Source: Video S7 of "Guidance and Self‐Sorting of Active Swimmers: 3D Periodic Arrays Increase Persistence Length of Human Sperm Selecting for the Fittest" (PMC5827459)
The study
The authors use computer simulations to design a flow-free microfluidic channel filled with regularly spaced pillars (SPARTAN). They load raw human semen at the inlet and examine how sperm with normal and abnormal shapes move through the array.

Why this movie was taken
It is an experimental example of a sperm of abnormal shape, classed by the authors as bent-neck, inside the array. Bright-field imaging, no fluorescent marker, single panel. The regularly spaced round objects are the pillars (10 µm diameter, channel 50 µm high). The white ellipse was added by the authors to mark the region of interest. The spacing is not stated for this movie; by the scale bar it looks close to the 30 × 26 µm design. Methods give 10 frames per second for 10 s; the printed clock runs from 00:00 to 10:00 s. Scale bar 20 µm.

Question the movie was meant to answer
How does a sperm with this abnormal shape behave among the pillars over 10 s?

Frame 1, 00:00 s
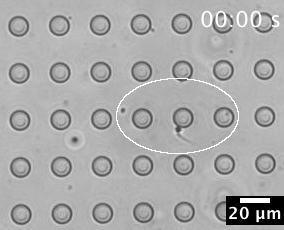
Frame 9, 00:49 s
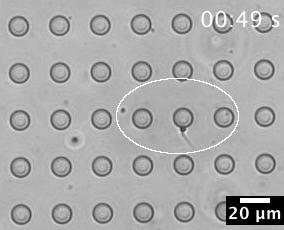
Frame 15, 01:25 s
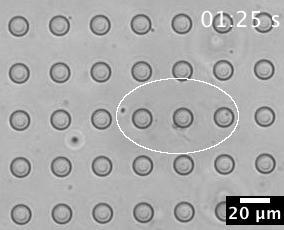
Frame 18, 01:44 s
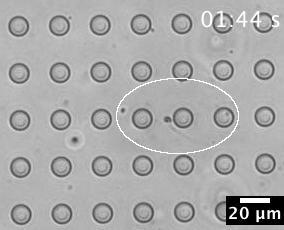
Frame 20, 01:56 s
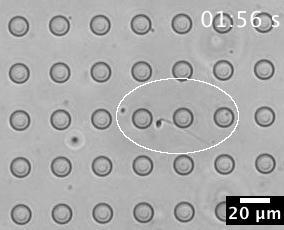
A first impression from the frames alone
Sawtooth motion on both pillars: slow creep toward the tail's side, then a fast slip the other way; the only escape follows a fast slip. Seen: on the first pillar the head creeps toward the side its tail slants to (frames 1-9), then slips back quickly (frames 14-17) and leaves (frame 18). On the second pillar it again shifts toward the tail's side and returns: down by frame 34 and back by 37, down at 50 and back by 59, down at 73 and back by 76, down at 90 and back at 91. The last returns are abrupt, and the notes give about 2-3 µm in 0.1 s. The dips appear to shrink with time and are roughly 1.6-2.3 s apart. The notes treat these as separate rocks and undone gains. Inference: this may be one stick-slip cycle. The fast phase goes the way the tail's push along the wall should drive the head, so each slip may be a failed repeat of the escape at frame 18. The slow phase runs against that push, which could mean turning torque from the bent neck, wall rolling or elastic recoil. With only four or five cycles, and a first one driven by a fast swing rather than a creep, regularity is not established.

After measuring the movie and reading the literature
Trapped sperm's head rocks, not slow-creep-fast-slip
One bent-necked human sperm held at a pillar rocks its head back and forth by a few micrometres, with fast jumps in both directions while the base of its tail mostly does not follow, so a one-way slow-creep, fast-slip cycle is not shown.

A bent-neck human sperm is caught head-first on one pillar, leaves it, and is caught by the next. The first reader saw a sawtooth: slow creep of the head toward the tail's side, a fast slip back, and an escape after a slip. The deciding test, comparing speeds in the two directions, went against this on the second pillar.

The dips are real, 4 of 4. Head tracking shows them at frames 34, 50-55, 73 and 90, each undone. The returns at 73->74 and 90->91 cover 2.1 and 2.9 um in one frame. On the first pillar the head drifts 23 deg over frames 1-9, with reversals, then swings 48 deg over 14-17 and leaves.

The sawtooth is not supported. The largest step of all is a descent in the supposedly slow direction (33->34, 4.8 um in one frame), and 3 of 4 dips contain a fast descent. Step sizes do not differ by direction (p=0.93) and are not skewed (p=0.99), while the same skewness test finds a synthetic sawtooth in 99.5% of trials. Only 1 of 4 cycles, the last, has the claimed form. The first pillar is asymmetric (p=0.012), but through the single escape swing. Timing is no more regular than correlated noise. A slip preceding escape is one event.

The neck adds a second objection. In 12 large head steps the tail base moved the opposite way in 5, stayed put in 4 and followed in 3; the slope is -0.20 (interval -0.41 to 0.20), far from the 1 expected if head and neck slid together. The tail base also changes sides of the head during the film. So the head appears to rock about its neck. I could not show that the neck's side-changes cause the dips: 3 of 4 dips follow a neck-above episode, which chance gives with p=0.20; opposed motion is p=0.06 against shuffled steps; the full-record correlation is weak; and the significant lagged one came from a window chosen afterwards. In fast descents the neck followed in 3 of 5, so some true sliding is possible. Rolling, bending and aliasing cannot be separated at ten frames per second.

Video S8, the only comparable movie, shows mainly one-way movement and then a fast swing the same way as the tail base changes side. No sawtooth: 0 of 1.

The paper says such sperm get stuck; Figures 1-4 and S6 do not plot contact. Tethered mouse sperm that tilt and relax are already described, as is slow turning of head-tethered human sperm. What is left is one cell in a new setting.

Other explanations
1. Directional stick-slip along the wall (first reader): about 10%. For: cycle 82-91, the return 73->74, the pillar 1 swing. Against: no speed asymmetry on pillar 2 with a test able to see it, fast descents in 3 of 4 dips, neck not carried along.
2. Head genuinely sliding to and fro, without direction preference, from fluctuating tail thrust: about 20%. For: symmetric steps, spectrum like AR(1), neck follows in 3 of 5 fast descents. Against: neck does not follow in any of 7 fast returns.
3. Sampling or tracking artefact for much of the pattern (aliased beat or roll at 9.8 fps; head centroid shifted by focus or by overlap with the pillar rim): about 10%. For: tethered human sperm beat near 20 Hz; head contrast and shape change through the film. Against: tail base moves smoothly over 10-28 frames as a sharp line, and the frame-19 head is smeared, so a fast beat should blur. Duplicated frames were not seen; blended frames are not fully excluded.

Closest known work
Nearest opened: PMC4354980 (passages), mouse: each beat gives torque for a productive or abortive roll; tethered sperm tilt slightly and relax without detaching; sparse rolls abruptly change path. Same: a held head tilting and relaxing. Differs: mouse, flat surface, beat-rate timing. Left as new: only the setting, one bent-neck human cell at a pillar with rocking of 1-5 um over seconds.
PMC5680276 (passages): head-tethered human sperm revolve at 0-0.5 Hz, beat about 20 Hz. Differs: adhesion, smooth turning.
PMC8387022 (passages), bovine: tethering suppresses rolling, most cells turn about the head. Differs: no pillar, no bent neck.
PMC10206458 (search abstract only): Paramecium at pillars, another mechanism.
Searches showed no paper on this exact motion, within open titles and abstracts.

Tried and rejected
Drift and duplicated frames: not the cause. Step asymmetry in four pillar 2 windows: all negative, with positive control. Periodicity: negative. Head-neck correlation over the full record: negative; sign agreement 10 of 19 opposite, i.e. chance. Neck opposed to head beyond shuffled steps: p=0.06. Dips following neck-above episodes: p=0.20. Lagged correlation: only in a post hoc window. Travelling wave in tail kymographs: none resolvable. The printed clock runs in base 60, so '01:25' is 1.42 s; times here use 0.102 s per frame. Cannot be run: roll against bend, true beat rate, slip before escape in many cells.

